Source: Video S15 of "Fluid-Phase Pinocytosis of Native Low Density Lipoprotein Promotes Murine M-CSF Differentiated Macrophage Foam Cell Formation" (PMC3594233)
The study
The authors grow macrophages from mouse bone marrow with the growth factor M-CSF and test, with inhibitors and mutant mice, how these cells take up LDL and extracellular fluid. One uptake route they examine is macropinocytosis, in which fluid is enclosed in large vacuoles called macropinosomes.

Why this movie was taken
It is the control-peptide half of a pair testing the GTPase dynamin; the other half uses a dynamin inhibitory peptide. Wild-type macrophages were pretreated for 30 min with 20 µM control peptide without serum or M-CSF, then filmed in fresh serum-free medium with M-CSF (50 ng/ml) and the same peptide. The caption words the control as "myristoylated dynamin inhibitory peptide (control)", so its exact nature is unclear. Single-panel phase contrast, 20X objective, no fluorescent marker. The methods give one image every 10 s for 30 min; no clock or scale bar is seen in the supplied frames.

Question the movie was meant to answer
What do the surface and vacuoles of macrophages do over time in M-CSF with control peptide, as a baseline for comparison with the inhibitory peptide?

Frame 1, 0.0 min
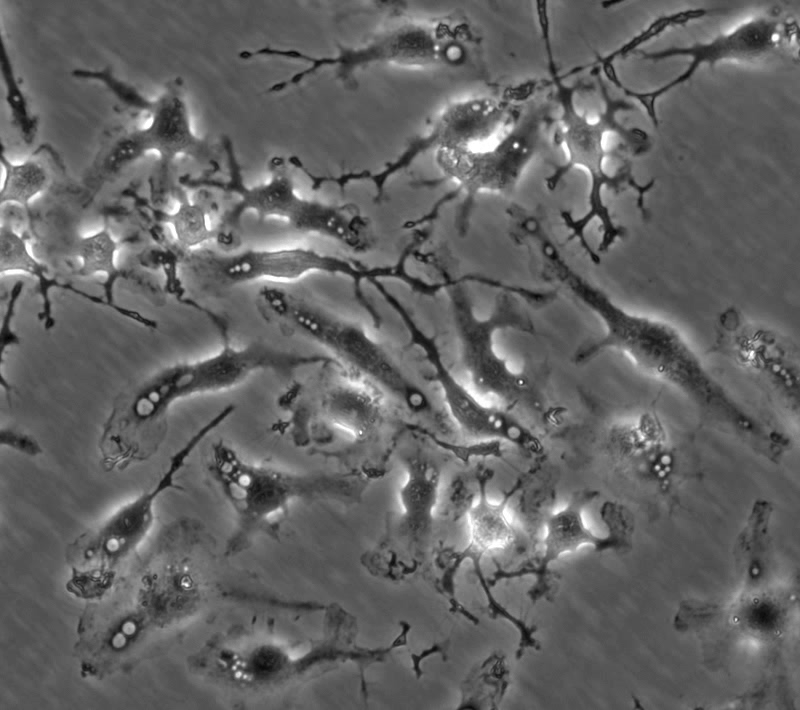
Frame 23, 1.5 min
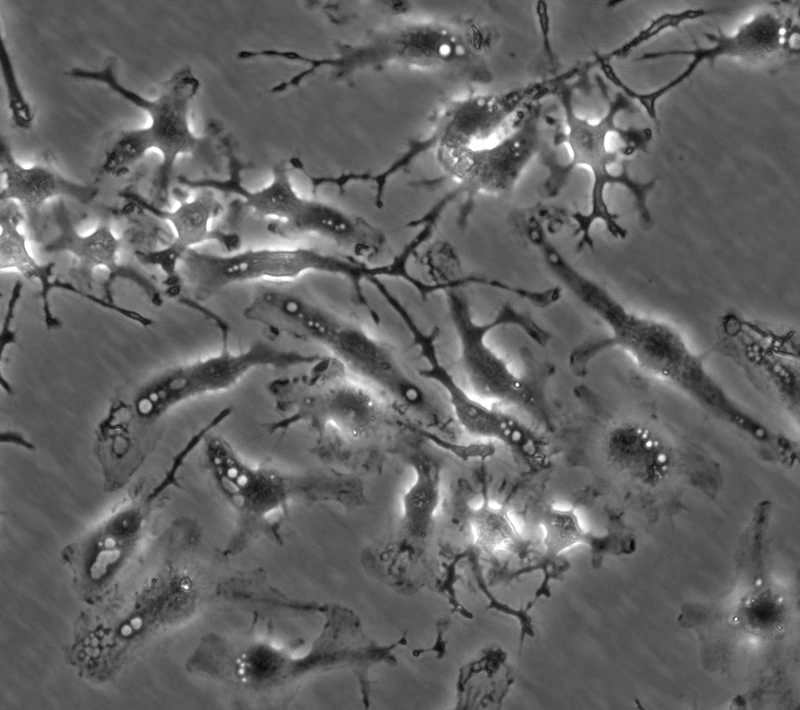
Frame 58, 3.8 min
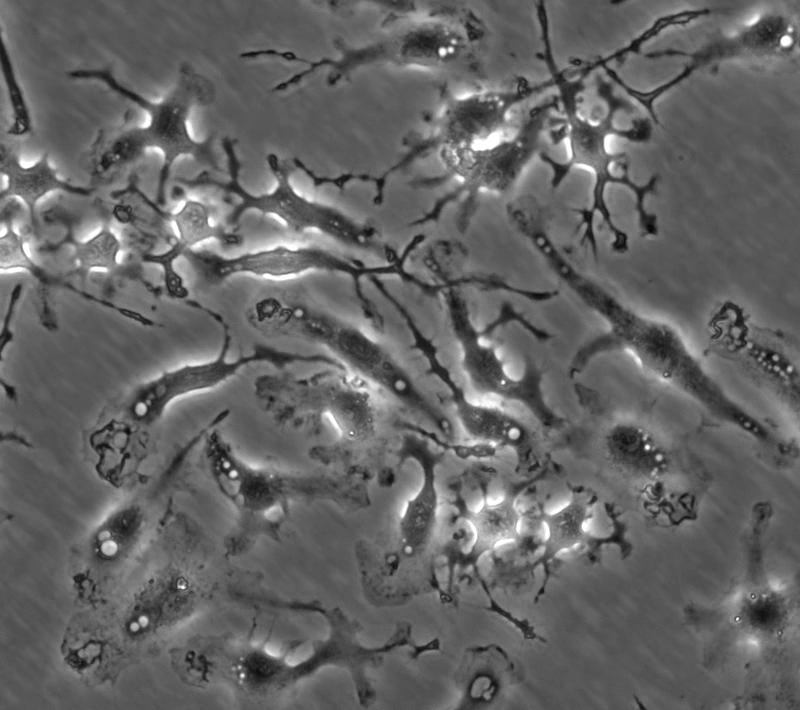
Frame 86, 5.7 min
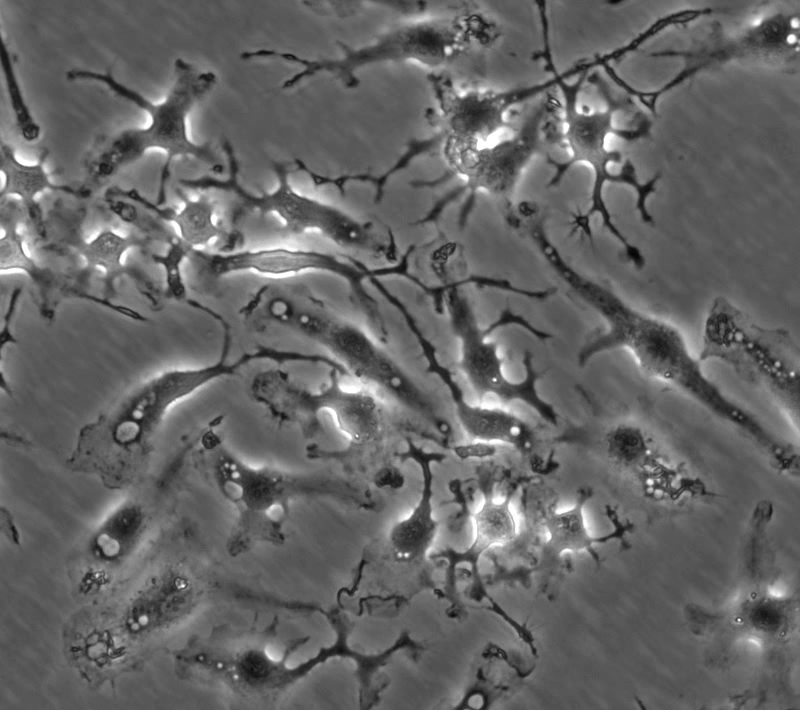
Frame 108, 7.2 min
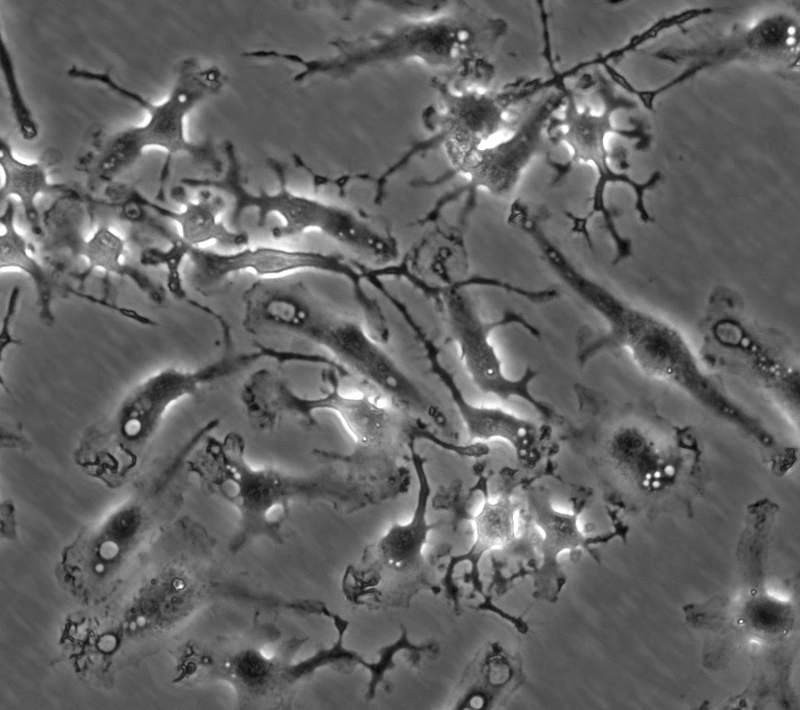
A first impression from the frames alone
One cell goes through two rounds of whole-cell spreading and contraction with little visible uptake. The cell is spread with a folded lamella at the start, compact and strongly haloed at about 12 min, widely spread again near 20-21 min, and compact again by 26-30 min. Folds appear at its margin in the spread phases, yet no large vacuole becomes clear. Its polarised neighbours keep cycling locally at their tips over one to four minutes. A slow whole-cell alternation, perhaps Rac-led spreading and Rho-led contraction, may therefore exist beside fast local bouts. The mechanism is inference, and two rounds do not establish a period.

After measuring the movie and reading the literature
One macrophage spreads and shrinks twice
In half an hour one of 13 mouse immune cells checked in this film drew in its thin skirt, spread it again and drew it in once more without forming a clearly visible large fluid vacuole; this looks like ordinary cell crawling, and its cause was not tested.

The mechanism cannot be judged: no Rac or Rho readout exists here, the Rac and ROCK inhibitor movies were not opened, and the film covers only about one and a half rounds. What follows concerns shape.

The first reader saw the cell correctly. It begins as a wide folded sheet, is a small bright-edged body with dark branching arms at 11-14 min, spreads into a sheet with a ruffled rim by 20-21 min, and is compact again from about 25 min. Unblinded hand outlines, leaving out thin arms, are about 11,200, 12,000, 3,000, 10,000 and 2,200 pixels at 0, 4.7, 12, 21 and 30 min. Its halo swings up, down and up while the rest of the field creeps upward. Drift and two defocused images are too small to explain this.

It is, however, one cell. Of 13 legible cells or cell positions in the film, scored once by eye, only this one makes both rounds; one other spreads mildly once and narrows again, and three simply become more compact or branched. 'Whole-cell contraction' is also too strong: the left sheet drains at 5-7 min and the lower one at 10-11 min, arms stay out and ruffle, and the body ends displaced. That fits a crawling cell with several competing sheets. A response to returned M-CSF may contribute.

No large round vacuole was seen in this cell, whereas neighbours show them plainly. My vacuole tracker failed its control cell, so this rests on the eye, and small vesicles cannot be excluded. The lower neighbour remodels its sheets and carries vacuoles, so remodelling and uptake are not exclusive.

No other movie gave a demonstrated repeat. A crude halo-swing measure was higher in the four other movies with M-CSF signalling intact than with its receptor blocked, but it mixes shape with movement, and by a second score this cell is near the median tile.

The paper uses this pair only to show that the dynamin peptide reduces macropinosomes. Its Table 3 and the figures opened contain no shape data. The nearest work opened describes monocytes alternating between broad and compact shapes; macrophage edge cycles and competing lamellae are also described. What is left is a slower single example. I judge it real, ordinary and of low interest.

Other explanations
Probabilities are for the main cause.
1. Response to M-CSF being given back after 30 min starvation, with spread cells later becoming compact: about 12%. For: 3 of 13 other cells go one way from flatter to more compact or branched, and field halo rises about 15%. Against: this cell was already compact at 12 min and re-spread by 21 min; cells are not synchronised. Time between adding M-CSF and frame 1 is unknown.
2. A distinct slow Rac/Rho whole-cell alternation beside fast local bouts: about 5%. For: three large halo swings. Against: 1 of 13 cells, about 1.5 rounds, sectors out of step, no return to the starting position. Mechanism untested. The paper's lack of effect of NSC23766 and Y-27632 on macropinocytosis does not decide it, as shape was not scored.
3. Overlap by a neighbour's lamella: about 3%. The rim at 21 min runs round this cell body, and on the left it borders bare substrate; the lower neighbour's sheet is separable. Some overlap at 4.7 min is possible.
4. Focus, drift or file artefact: about 1%.
5. Stress, peptide toxicity or a pre-mitotic cell: about 4%. It re-spreads and stays active; no division is seen.
Separate from these: small macropinosomes below what a 0.3 NA phase objective shows cannot be excluded, so the claim is only 'no large vacuole seen'.

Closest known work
Nearest: PMC4848558 (opened by passages): human monocytes extend one or more broad lamellipodia one moment and are compact or comma-shaped the next; it also summarises that mouse macrophages lacking RhoA and RhoB are highly branched through impaired lamellipodial retraction. Same: one mononuclear phagocyte alternating between spread and compact shapes. Differs: loosely attached human monocytes in chemotaxis. Left as new: a slower example, about 1.5 rounds in 30 min, in one M-CSF mouse macrophage with no large vacuole seen.
PMC12132572 (opened by passages; preprint): protrusion-retraction cycles at bone-marrow macrophage edges counted over 5 min. Differs: local edge kymographs, not whole-cell shape.
PMC5436877 (opened by passages): model of random, persistent or out-of-phase lamellipodia through Rac/Rho and adhesion feedback. Differs: melanoma cells on posts.
PMC7380942 (abstract only; not opened): Rac1/Rho oscillations drive front protrusion and retraction. Differs: not M-CSF macrophages in the abstract.
PMC4215254 (mouse macrophages lacking Rho; tried, not available).
PMC3594233 (source, opened): does not report it.

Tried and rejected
Fixed-box texture footprint: did not follow the sheet. LoG vacuole detector: found halo. Stricter vacuole tracker: 11 false or doubtful tracks in the chosen control cell. Automatic ranking of slow halo swings in S16, S3 and S2: top tiles largely moving or rounding cells; this cell's score 0.31 against medians 0.27, 0.27, 0.15. My earlier reading that such cycles are common was dropped after the cell-by-cell count gave 1 of 13. Searches for whole-cell spreading cycles in M-CSF macrophages found no exact match.

